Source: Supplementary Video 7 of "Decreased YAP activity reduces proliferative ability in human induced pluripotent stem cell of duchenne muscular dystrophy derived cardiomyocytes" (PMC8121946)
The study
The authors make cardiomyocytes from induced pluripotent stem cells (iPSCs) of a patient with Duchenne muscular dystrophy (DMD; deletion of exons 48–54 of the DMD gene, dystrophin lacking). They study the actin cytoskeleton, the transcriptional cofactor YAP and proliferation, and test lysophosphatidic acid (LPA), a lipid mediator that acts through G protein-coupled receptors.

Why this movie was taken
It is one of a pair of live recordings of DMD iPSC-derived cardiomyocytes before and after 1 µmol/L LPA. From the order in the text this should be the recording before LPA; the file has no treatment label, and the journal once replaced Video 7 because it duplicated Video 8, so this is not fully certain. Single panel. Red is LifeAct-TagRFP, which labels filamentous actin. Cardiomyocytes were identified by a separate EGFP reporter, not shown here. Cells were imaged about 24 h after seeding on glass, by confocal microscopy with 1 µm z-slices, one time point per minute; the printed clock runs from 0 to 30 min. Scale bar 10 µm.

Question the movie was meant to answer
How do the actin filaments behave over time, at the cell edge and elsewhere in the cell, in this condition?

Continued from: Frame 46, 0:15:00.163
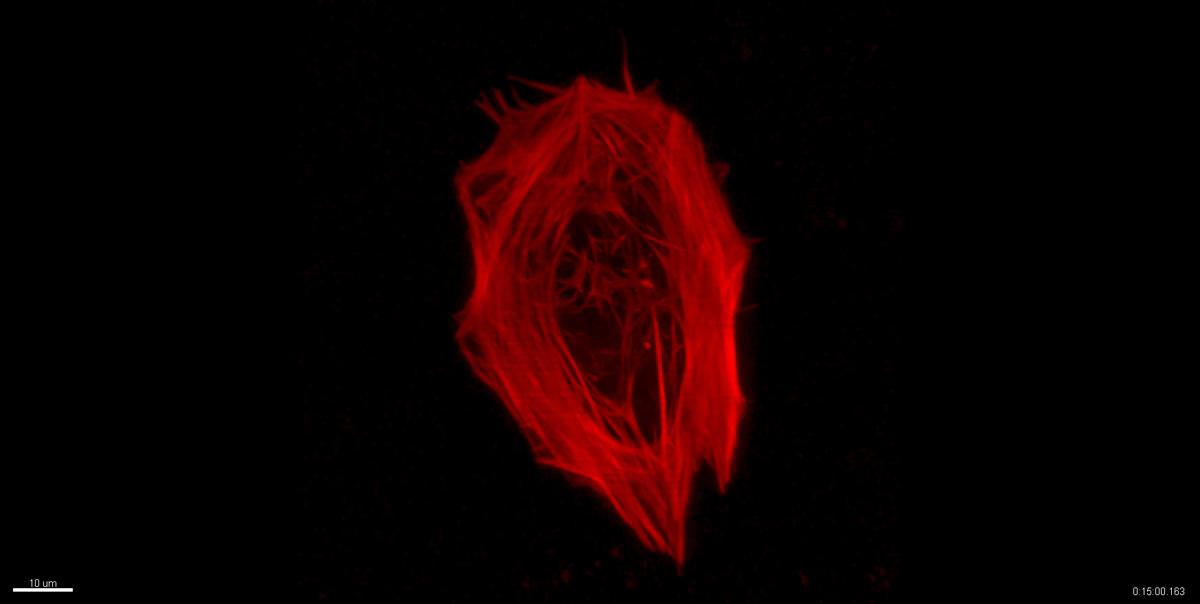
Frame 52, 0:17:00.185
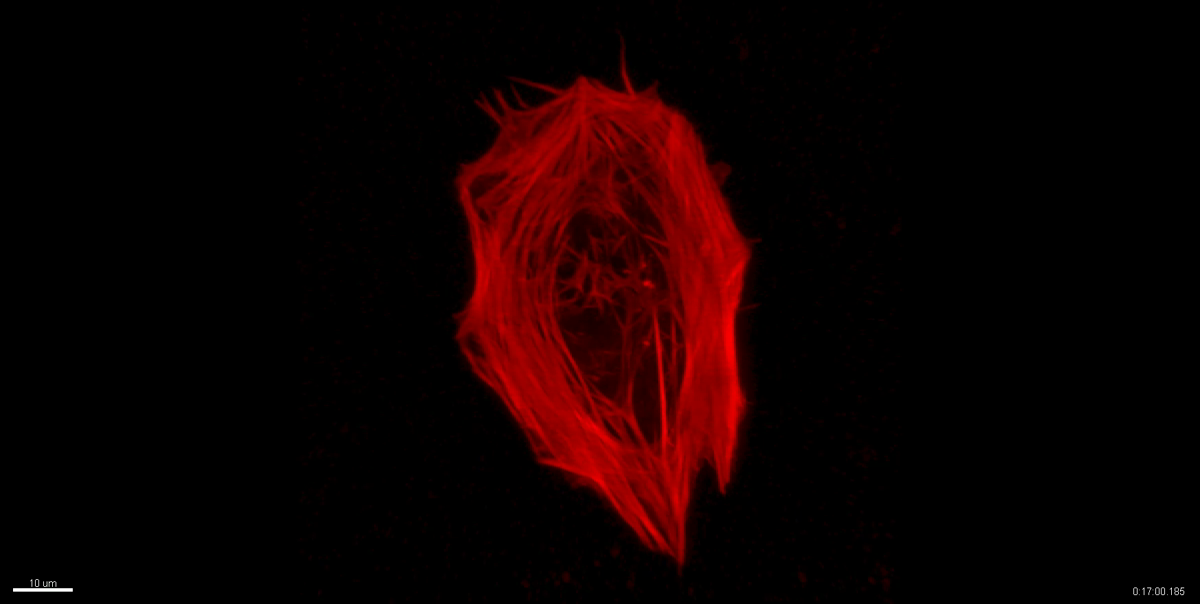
The cell's load-bearing bundles stay anchored for two more minutes, while the longest blunt-end spike starts to bend. Its lower shaft leans about 0.5 µm toward the apex, with the base still in place, so the spike is losing the straightness it had kept since the start. The spike beside the apex holds its lowered angle, and the small flank bulge still does not advance. In filopodia of other cells, bending can come from compression by the membrane or from twist built up in the actin shaft (PMC8960877); nothing here separates these from passive flexing.

The oblique band on the blunt-end shoulder fades and the curved fibres resolve more singly, following paths already traceable at fifteen minutes. The central branches, bright spots and long straight cable become slightly clearer too, and whole-cell LifeAct rises by a few percent. A gain shared by separate structures suggests better overall sampling, not simultaneous bundling everywhere. The central mesh keeps its junctions, so it probably remains crosslinked or tethered, with any subunit exchange occurring within a stable layout.

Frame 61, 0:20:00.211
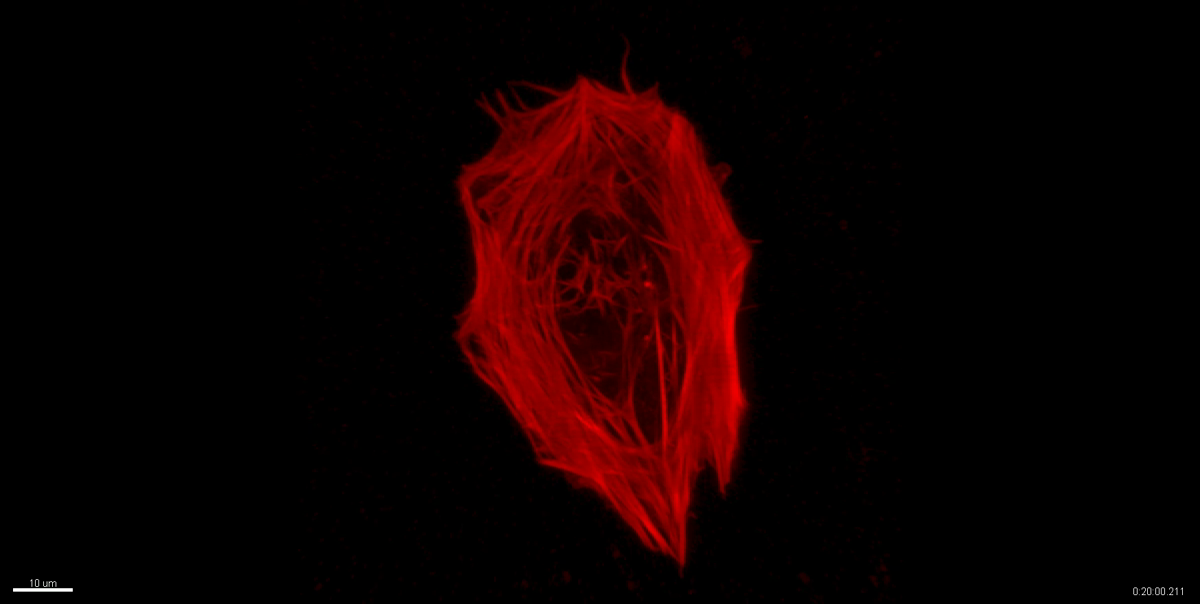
The cell's main bundles stay anchored for three more minutes, while its longest spike buckles into a shallow S. Its lower shaft bows toward the apex and its outer part curls the other way, with little change in length along the shaft, so this is bending and not growth or retraction. The spike beside the apex stays low against the margin and the short spike next to it now curves as well. These protrusions are therefore flexible and at least partly free of the glass. A shaft under compression buckles, and so can one in which twist accumulates, as reported for filopodia of other cells (PMC8960877); here the cause is not reported.

Inside, the tip, marginal corners, flank cables and branch junctions hold their places, and the brightest spot does not move. The small actin spot beside the long straight cable shifts by nearly 1 µm toward the blunt end by twenty minutes, so it is not rigidly tethered. The flank bulge looks rounder again without advancing, consistent with slight membrane movement rather than sustained, actin-driven protrusion.

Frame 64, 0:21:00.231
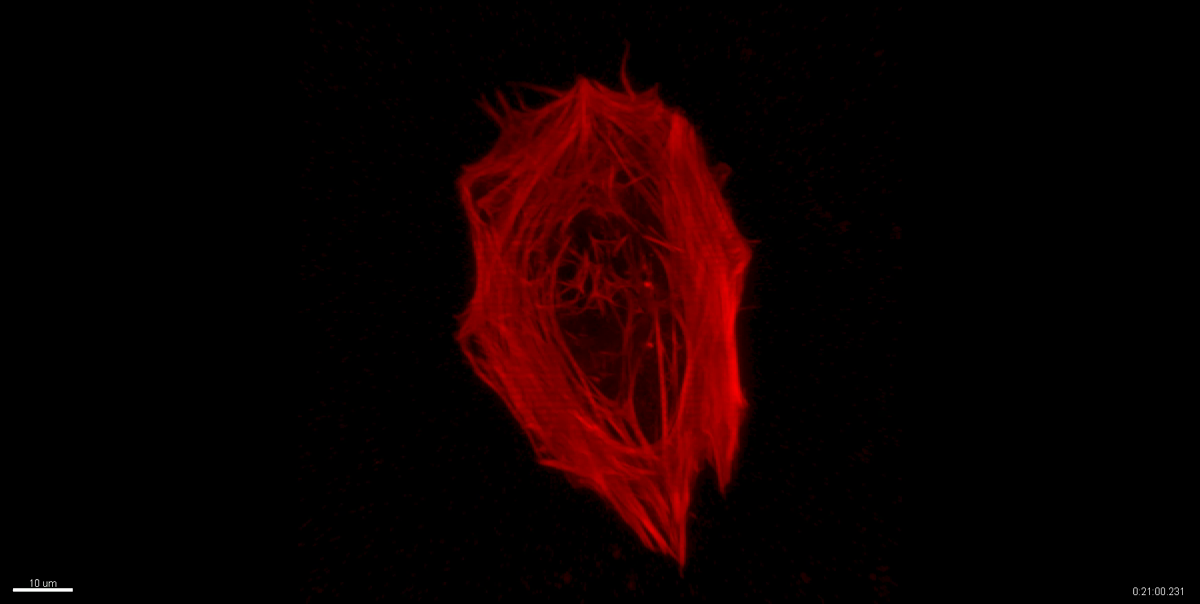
The cell keeps its load-bearing framework anchored for another minute: the tip, concave margins, flank cables and central branch junctions hold their places.

The clearest local change is in the small actin spot beside the long straight cable, on the pointed-tip side of the brighter main spot. It moves about 1 µm toward the pointed tip, undoing its last shift, while the main spot stays put, so whole-cell drift does not explain it. Small actin structures can be carried by flowing filaments or on vesicles, but a step back along the same path within a minute speaks against steady flow and suggests a loose tether or a vesicle moving both ways.

The long straight cable dims along an unchanged path, but LifeAct dims across the cell in the same minute, the oblique shoulder band becomes more visible and strong cross-lines return, so uneven sampling is at least as likely as loss of actin. The longest blunt-end spike keeps its lower bend; its outer part looks less curled and slightly shorter, consistent with a flexing free end whose tip is partly out of view.

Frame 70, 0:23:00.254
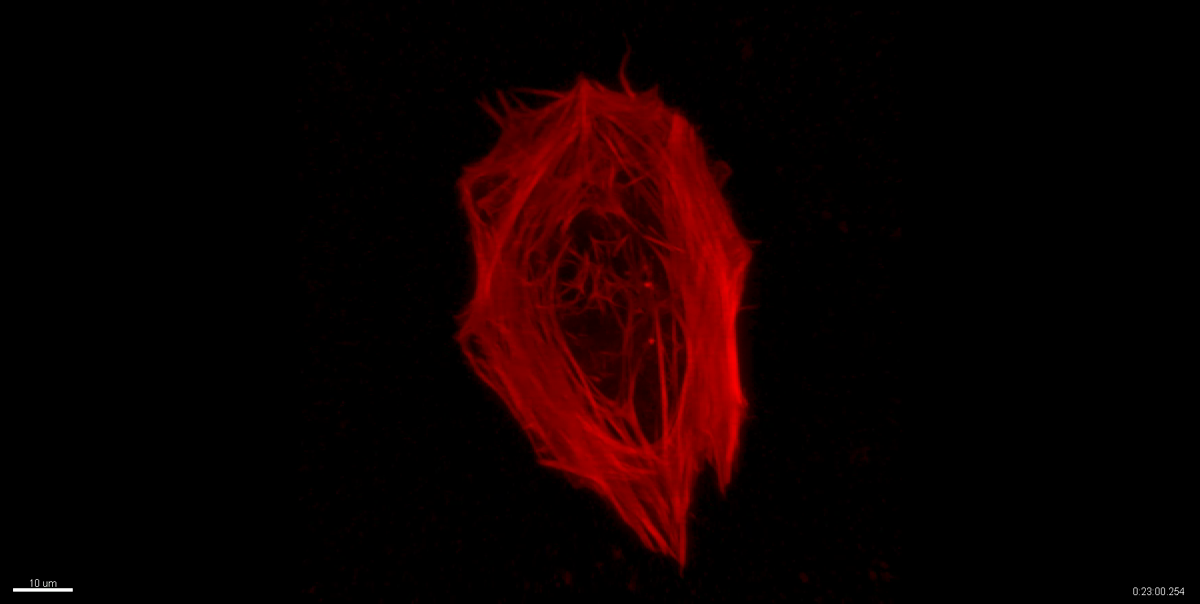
The cell's thin protrusions collapse further while its main bundles stay anchored. The spike beside the apex swings down again, by about 0.8 µm at mid-length between twenty-one and twenty-three minutes, and now lies over the curved short spike next to it. In spreading fibroblasts, filopodia that fail to form stable contacts with the matrix bend, move along the edge and fuse with their neighbours (PMC4167701), so weak attachment is a reasonable guess here, although adhesions are unlabelled. The longest spike stays bent in an S.

The small actin spot beside the long straight cable jumps about 1.5 µm toward the blunt end by twenty-two minutes, then comes a little over half of the way back by twenty-three, while the main spot above it stays put. It could be loosely tethered, or an actin-coated vesicle moving back and forth; with one stack per minute and no membrane marker, I cannot tell.

On the blunt-end shoulder the oblique band stands out again along a path already visible, so new bundling or a beat is not required. The long straight cable keeps its course without clear further thinning, and the central branches keep their junctions.

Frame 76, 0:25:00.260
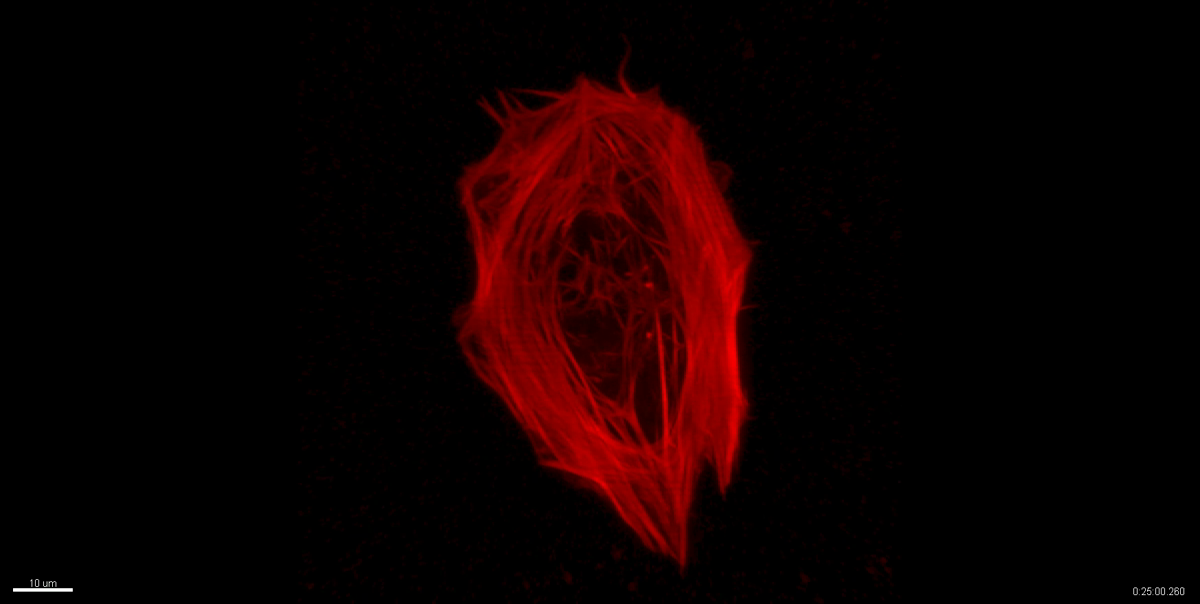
The cell spreads a small, thin sheet of actin at the corner below the concave margin. At twenty-three minutes this corner carries only two short points with a narrow web between them; a faint veil appears beside them at twenty-four and by twenty-five fills the gap, adding roughly 3 µm². Its low LifeAct signal and rounded outline suggest a small lamellipodium or ruffle, in which a branched actin network usually pushes the membrane, though no Arp2/3 or membrane marker shows this.

The small actin spot beside the long straight cable shifts just under 1 µm toward the blunt end by twenty-four minutes and stays near there at twenty-five, while the brighter main spot keeps its place. This fits short, halting motion, by a loose tether or a vesicle.

At the blunt end, the longest spike's visible tip reaches perhaps 1 µm further as its bend deepens, which could be flexing into view or slight growth. The load-bearing bundles show no net remodelling: the oblique shoulder band remains visible and the central branches dim with their junctions preserved.

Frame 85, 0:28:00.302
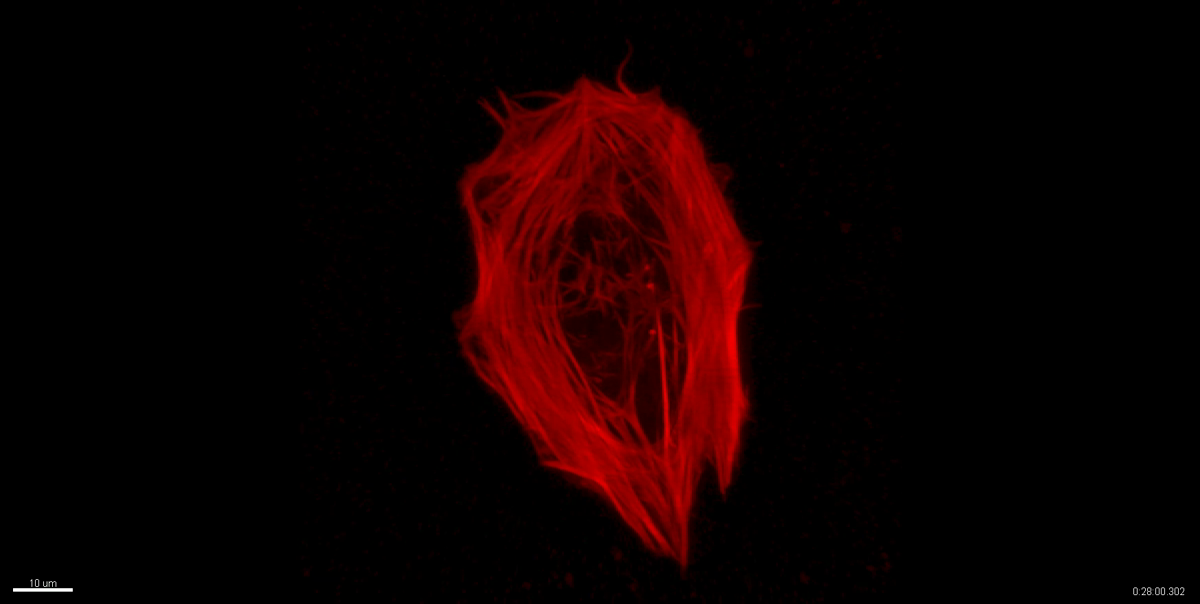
The cell holds the thin actin veil at its corner for three more minutes, so this was not a momentary flicker, but the veil does not advance further. Such a protrusion that spreads quickly and then stalls is still small beside a cell whose flank cables and main margin stay in place.

The spikes keep folding. The spike beside the apex sinks until it lies nearly along the margin and curves back toward its neighbour, which it appears to join, enclosing a small gap. The longest spike keeps its attachment to the margin, but its lower shaft bows further toward the apex and its outer part bends back into a hook, with its overall length roughly kept. Both changes fit loose fibres folding, not tip growth.

The small actin spot beside the long straight cable wavers by about half a micrometre from twenty-five to twenty-seven minutes, then by twenty-eight steps about 0.9 µm toward the blunt end, while the main spot stays put. Repeated shifts this way now add up, so slow net travel is possible. The oblique shoulder band fades and the flank cables and branches sharpen along old paths, which does not require new assembly.

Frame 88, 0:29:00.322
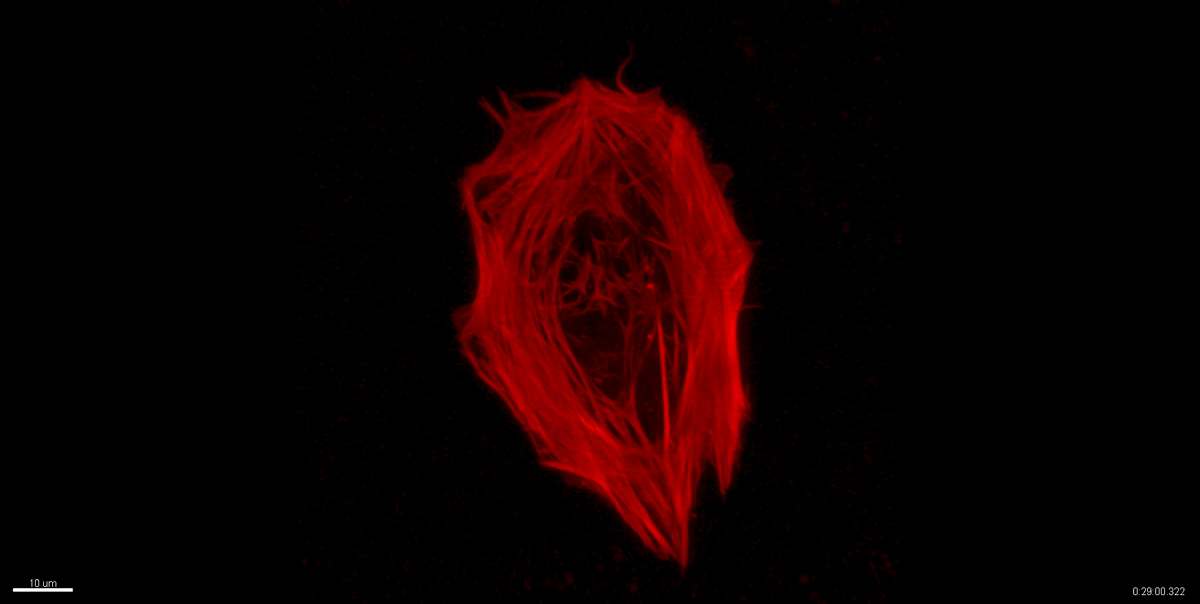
The small actin spot beside the long straight cable reverses direction, moving about 0.8 µm back toward the pointed tip, while the main spot stays put. It still lies nearly 2 µm nearer the blunt end than it did at thirteen minutes, so its halting steps have produced net travel within the cell. The fine actin strands around the long straight cable have crept the same way, more slowly, by about half a micrometre over the whole recording, so slow flow of this bundle could carry the spot while a loose tether or vesicle motion adds the back-and-forth steps.

The load-bearing framework remains anchored. The central branches and the short oblique filament at the border of the actin-poor centre sharpen together along their old paths, so local bundling is not required. At the edge, the thin veil at the corner persists, the spike beside the apex stays folded along the margin, and the longest spike's hook deepens slightly on the same base, without clear growth. Baseline motion remains confined to thin protrusions, small veils and loosely held actin structures.

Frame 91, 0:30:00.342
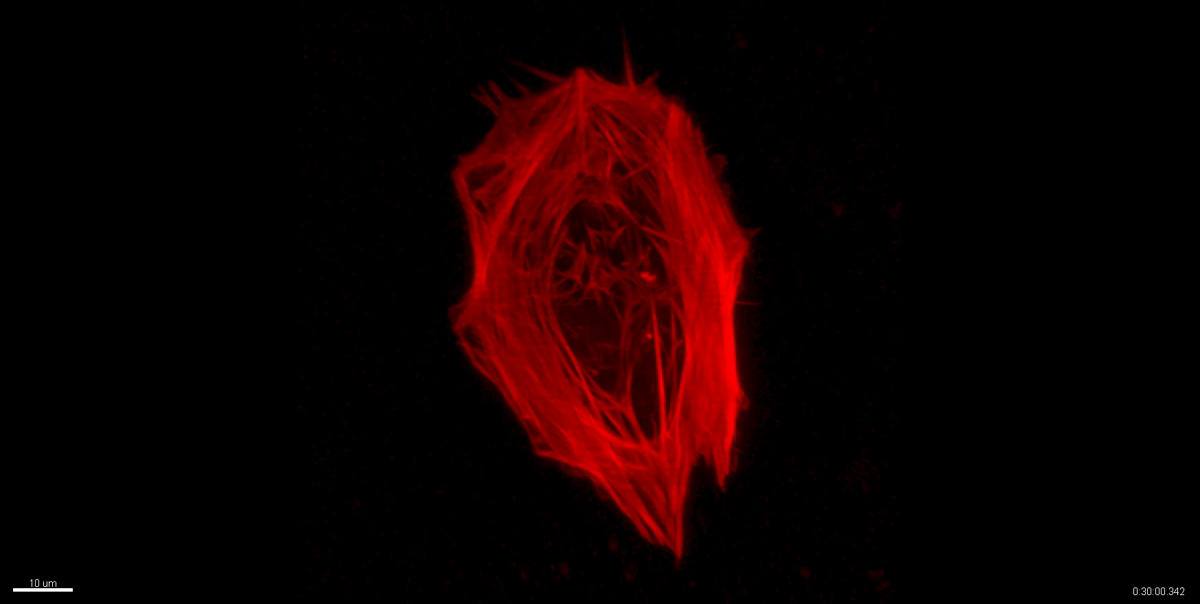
The cell almost certainly has not moved as this last image suggests, because the image is the start of the recording shown again. Every structure returns at once to its first state: the hooked longest spike is straight, the folded spike beside the apex stands out at its original angle, the corner veil and the bright spots have their first shapes, and the cell sits where it began. LifeAct brightness, which had fallen by about a tenth since the start, probably by bleaching, is also fully restored, and even the faint background grain matches. Neither contraction nor relaxation could reverse bleaching, and a beat would not restore folded spikes and the noise, so nothing about tension or beating can be read from the jump.

The usable record therefore ends at 29 minutes. To that point the bundles and branch junctions kept their layout and the main margin neither advanced nor withdrew; the change was in thin protrusions that bent and folded, a small corner veil that spread, and a small actin spot that moved in short steps. Subunit turnover in the stable bundles remains unmeasured.

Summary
LifeAct shows a dystrophin-deficient cardiomyocyte with thick, stress-fibre-like F-actin cables along both flanks of an actin-poor centre. These probably carry tension between integrin adhesions, although myosin and adhesions are unlabelled. From 0 to 29 min the cables, concave margins and branch junctions kept their layout, while LifeAct fell by about a tenth, probably by bleaching. The oblique shoulder band came and went (strong at 0–1, 3, 6–8, 13–16 and 21–26 min), always when the whole cell looked dimmer, so this is most likely a depth-sampling effect, not contraction or assembly.

Apex, tip, mesh and corners shifted together by about 1.7 µm, as in stage drift, so the mesh did not creep through the cell. What did change was peripheral or small: edge spikes bent and folded from about 9 min, a thin veil spread at one corner at 24–25 min and persisted, and a small actin spot moved in short steps.

The 30 min image is a repeat of the first one and must not be used as an endpoint.

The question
Largely answered for this cell at one stack per minute. Interior bundles persist, with at most slow creep: strands around the long straight cable moved about 0.5 µm, and straight cables on the inner side of the adjacent flank perhaps 1 µm, toward the blunt end over 29 min. The main margin shows no sustained advance or withdrawal; edge activity is in spikes and small veils of a few square micrometres.

The paired recording (Video 8) shows the same cell, recognisable by its cables and spots but dimmer, so it was probably filmed later, which supports reading this one as before LPA. There the long spikes are gone and thin ruffled sheets border the apex, a corner and a flank from its first image. LPA could explain this, but spikes were already folding and a corner veil already spreading here, and one cell without an untreated time control cannot prove an effect. Persistence also does not measure subunit turnover, and beats or fast filopodia are missed.

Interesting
First, the spikes fail mechanically without withdrawing. The one beside the apex swings by about 30 degrees onto the margin and appears to join its neighbour, while the longest goes from straight to S-shaped to hooked with its length kept at about 8–9 µm. Elsewhere, filopodia without stable matrix contact bend and fuse with neighbours (PMC4167701), and twist in the actin shaft can buckle them (PMC8960877). I am sure of the motion, not the cause. Faster imaging with a membrane dye, paxillin and fascin would help.

Second, the corner veil first shrinks to a short spike by 12 min, then spreads by roughly 3 µm² in two minutes and stays. This could be a small Arp2/3-driven lamellipodium. My confidence is moderate; cortactin labelling and an Arp2/3 inhibitor would test it.

Third, the small actin spot steps by 0.5–1.5 µm both ways, yet ends nearly 2 µm nearer the blunt end than at 13 min, while the larger spot stays in the mesh. Slow flow of the neighbouring cables plus a loose tether, or a vesicle, could produce this. I am confident that it moves and unsure what it is. Rapid two-colour imaging with endosomal markers, and blebbistatin to stop flow, could distinguish these.

